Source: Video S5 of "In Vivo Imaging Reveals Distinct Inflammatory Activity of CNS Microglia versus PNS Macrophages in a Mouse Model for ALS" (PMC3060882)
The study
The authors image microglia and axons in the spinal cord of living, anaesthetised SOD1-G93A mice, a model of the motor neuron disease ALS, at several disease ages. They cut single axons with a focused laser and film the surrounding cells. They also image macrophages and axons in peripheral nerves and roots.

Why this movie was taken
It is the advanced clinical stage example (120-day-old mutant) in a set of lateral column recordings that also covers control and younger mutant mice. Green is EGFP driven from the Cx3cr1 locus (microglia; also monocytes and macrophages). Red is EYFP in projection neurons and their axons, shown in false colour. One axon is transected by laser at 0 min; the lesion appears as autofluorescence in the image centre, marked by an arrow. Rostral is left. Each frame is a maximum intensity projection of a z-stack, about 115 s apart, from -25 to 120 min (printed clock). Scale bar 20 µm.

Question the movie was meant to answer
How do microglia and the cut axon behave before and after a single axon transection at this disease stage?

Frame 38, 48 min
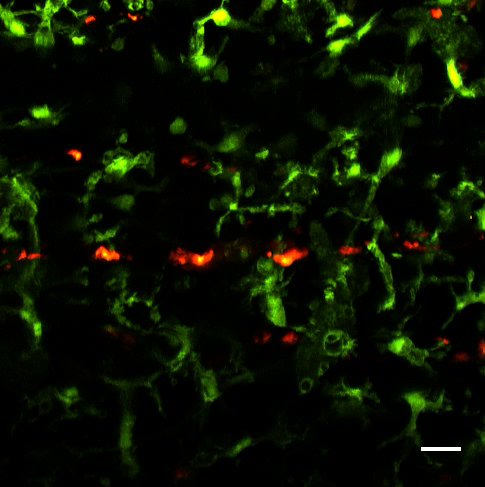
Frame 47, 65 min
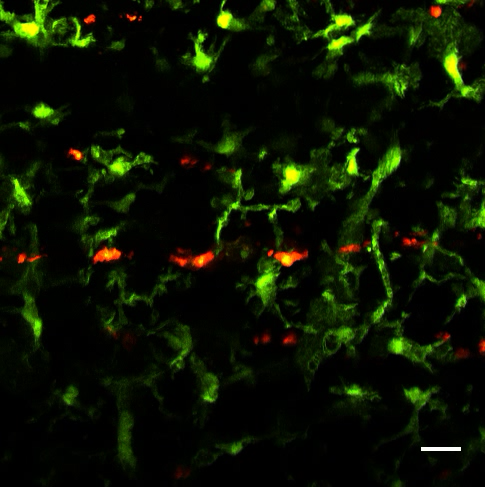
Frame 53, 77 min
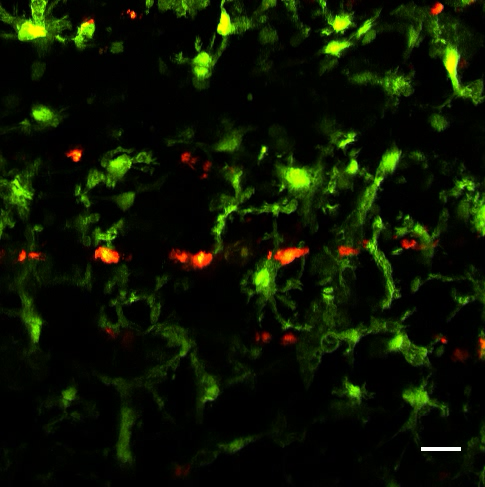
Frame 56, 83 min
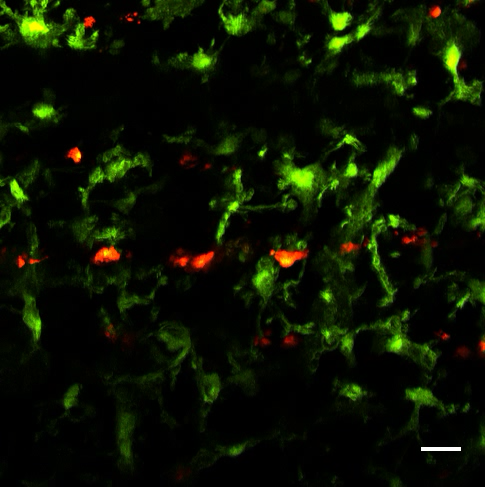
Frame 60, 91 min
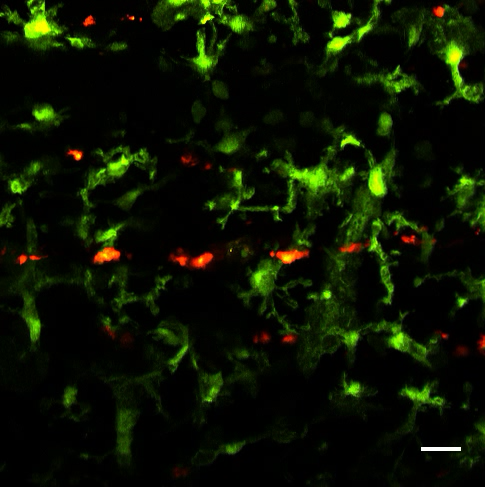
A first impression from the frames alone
A delayed, sequential wave of soma mobilisation on the caudal side of the cut. Three bodies near the injury mobilise or appear in turn. One slides along its stalk at about 42-57 min. A bright compact soma then appears across the axon at about 57-69 min, where only small bright pieces and faint membrane were seen at 48-57 min. The veil cell's soma moves into its own veil at about 83-91 min. Each becomes associated with broad, ruffled membrane. The notes treat these as separate events and do not describe the second soma's arrival. Together they could be a slow body-level response that replaces the missing process response, drawn by the cut or by old debris. They could equally be chance in a restless population, and the second soma could have risen from another depth.

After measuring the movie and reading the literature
Late cell movements near cut match uncut tissue
In one late-stage ALS mouse, three immune cells shift or appear 30 to 90 minutes after a nerve fibre is cut, but only one of the three is both near the cut and moving towards it, and similar movements were seen in the single available recording of a same-age mouse with no cut.

In advanced SOD1-G93A disease, lateral-column microglia react weakly when an axon is cut. The first reader suspected a slower reply: three cell bodies near the cut mobilising in turn. The tests that would decide this, z-stacks, a sham and repeat animals, are not available, and pre-cut tracking is too short (about 6 cell-hours).

The events exist, but only 1 of the 3 cells is both near the cut and moving toward it. Cell A rests 40-45 µm from the cut, then slides along its stalk between frames 36 and 42, from 40.7 to 18.7 µm, and stays beside the caudal fragment. Cell B does not visibly arrive. A bright streak with faint membrane lies there from frame 31; it swells into a compact soma between frames 45 and 46 and later drifts away from the cut, from 48 to 60 µm. It may have risen from another depth. Cell C moves inward but stays 76-92 µm away, outside the claimed zone, and its step coincides with two discontinuities in the image sequence.

The closest control is uncut tissue of the same age. Soma shifts of at least 8 µm within 19 minutes numbered 7 in 67 cell-hours here and 12 in 43 in Video S6; S6 was higher at all six settings, though narrowly at the strictest linking. Only 3 of the 7 shifts pointed inward. One cell over 100 µm away moved 12 µm away from the cut. Video S6 also shows bright somata emerging in faint veils without injury, as cell B does.

Some measurements go the other way. Shifts were about twice as frequent within 60 µm as beyond (2 in 12 against 5 in 55 cell-hours), the largest tracked shift was the nearest and inward, and EGFP rose caudally but not rostrally. These rest on two near events, one inward and one outward. The gain at the cut is equalled by 12-19% of same-size discs in the field, and the caudal side carried more EGFP beforehand. The 105-day uncut movie, seen only as stills, showed no obvious soma moves.

The source paper already reports permanent spontaneous ameboid migration in clinical mutants and a partly lost directed response. Its score does not separate processes from somata, and Fig. 2A shows 60 minutes only. A late response by cell A cannot be excluded or claimed. I judge the wave unsupported, and spontaneous movement the likely account (about 75%); its cause is untested.

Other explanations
1) One cell only (A, 1 of 3) makes a genuine delayed soma response to the cut or the caudal fragment: about 19%. For: it rests 40-45 µm away for over an hour of recording, then moves 22 µm inward in about 12 min and stays beside the fragment; the near rate exceeds the far rate by about 2 times, on 2 events. Against: it slides along an existing stalk, axon debris was there before the cut, and remote and uncut somata also make shifts of 12 µm or so.
2) A coordinated caudal wave of three cells: about 4%. Against: only 1 of 3 is near and inward; B leaves; C stays 76 µm or more away. For: C also moves inward, and the caudal-rostral EGFP asymmetry, though A, B and their veils probably make up much of that signal (inference) and the caudal side already had more EGFP before the cut (12-15 against 8-10).
3) Depth or focus change as the cause of all events: about 2%. Unlikely for A and C, quite possible for B's sudden compaction, which has no lateral path; not decidable from projections.
4) Slow activation by imaging or surgery over time: not separable from spontaneous movement here; global green rises and no sham of equal length exists.

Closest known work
Nearest: PMC3060882 (source, opened): same tissue; reports spontaneous ameboid migration in uncut 120-day mutants and a reduced directed response. What is left as new is only the description of one cell (A) that shifts inward 45-55 min after a cut, which is not evidence of a new behaviour.
PMC3428282 (opened by keyword, same group, methylene blue): same injury in the lateral column; restates reduced injury-directed response at clinical stages; the passages read do not describe delayed soma moves.
PMC13476746 (opened by keyword): cortical laser lesion; microglia start moving about 8 h after the lesion and 26% migrate; region, onset and disease state differ.
PMC10629543 (abstract in search only): about 5% of cortical microglia mobile at rest, more after a microbleed.
PMC6019563 (abstract in search only): coordinated microglial migration after a microbleed.
PMC5965271 (title seen in a reference list): could not be opened.

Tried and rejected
First tracker settings (3.5 µm link distance) recovered cell A's move in a check but missed it in a check, where red subtraction was only partial; a check rates were discarded. A check restored full subtraction and loosened linking, and recovers cell A (13.3 µm). It does not score cell C's stepwise move at 8 µm, so counts miss real moves. In S6, which is denser and brighter on display, the loosest linking probably makes some false links; the strictest settings there give 0.15-0.19/h, still above 0.10-0.12 here, a small difference on few events. The same grey threshold in two differently scaled movies is a weakness.
A threshold-area measure at the cut: this movie rises by at most 0.11 (75 min), against 0.23 in S1 at 45 min, 0.8 in S3 and 0.72 in S4 at 60 min, so the measure does find a real response. Values depend on display scaling, and cut positions in S1, S3 and S4 were read off the arrows.
Tests that could not be run: z-stack tracking, sham exposure, repeat animals, a useful pre-cut rate.

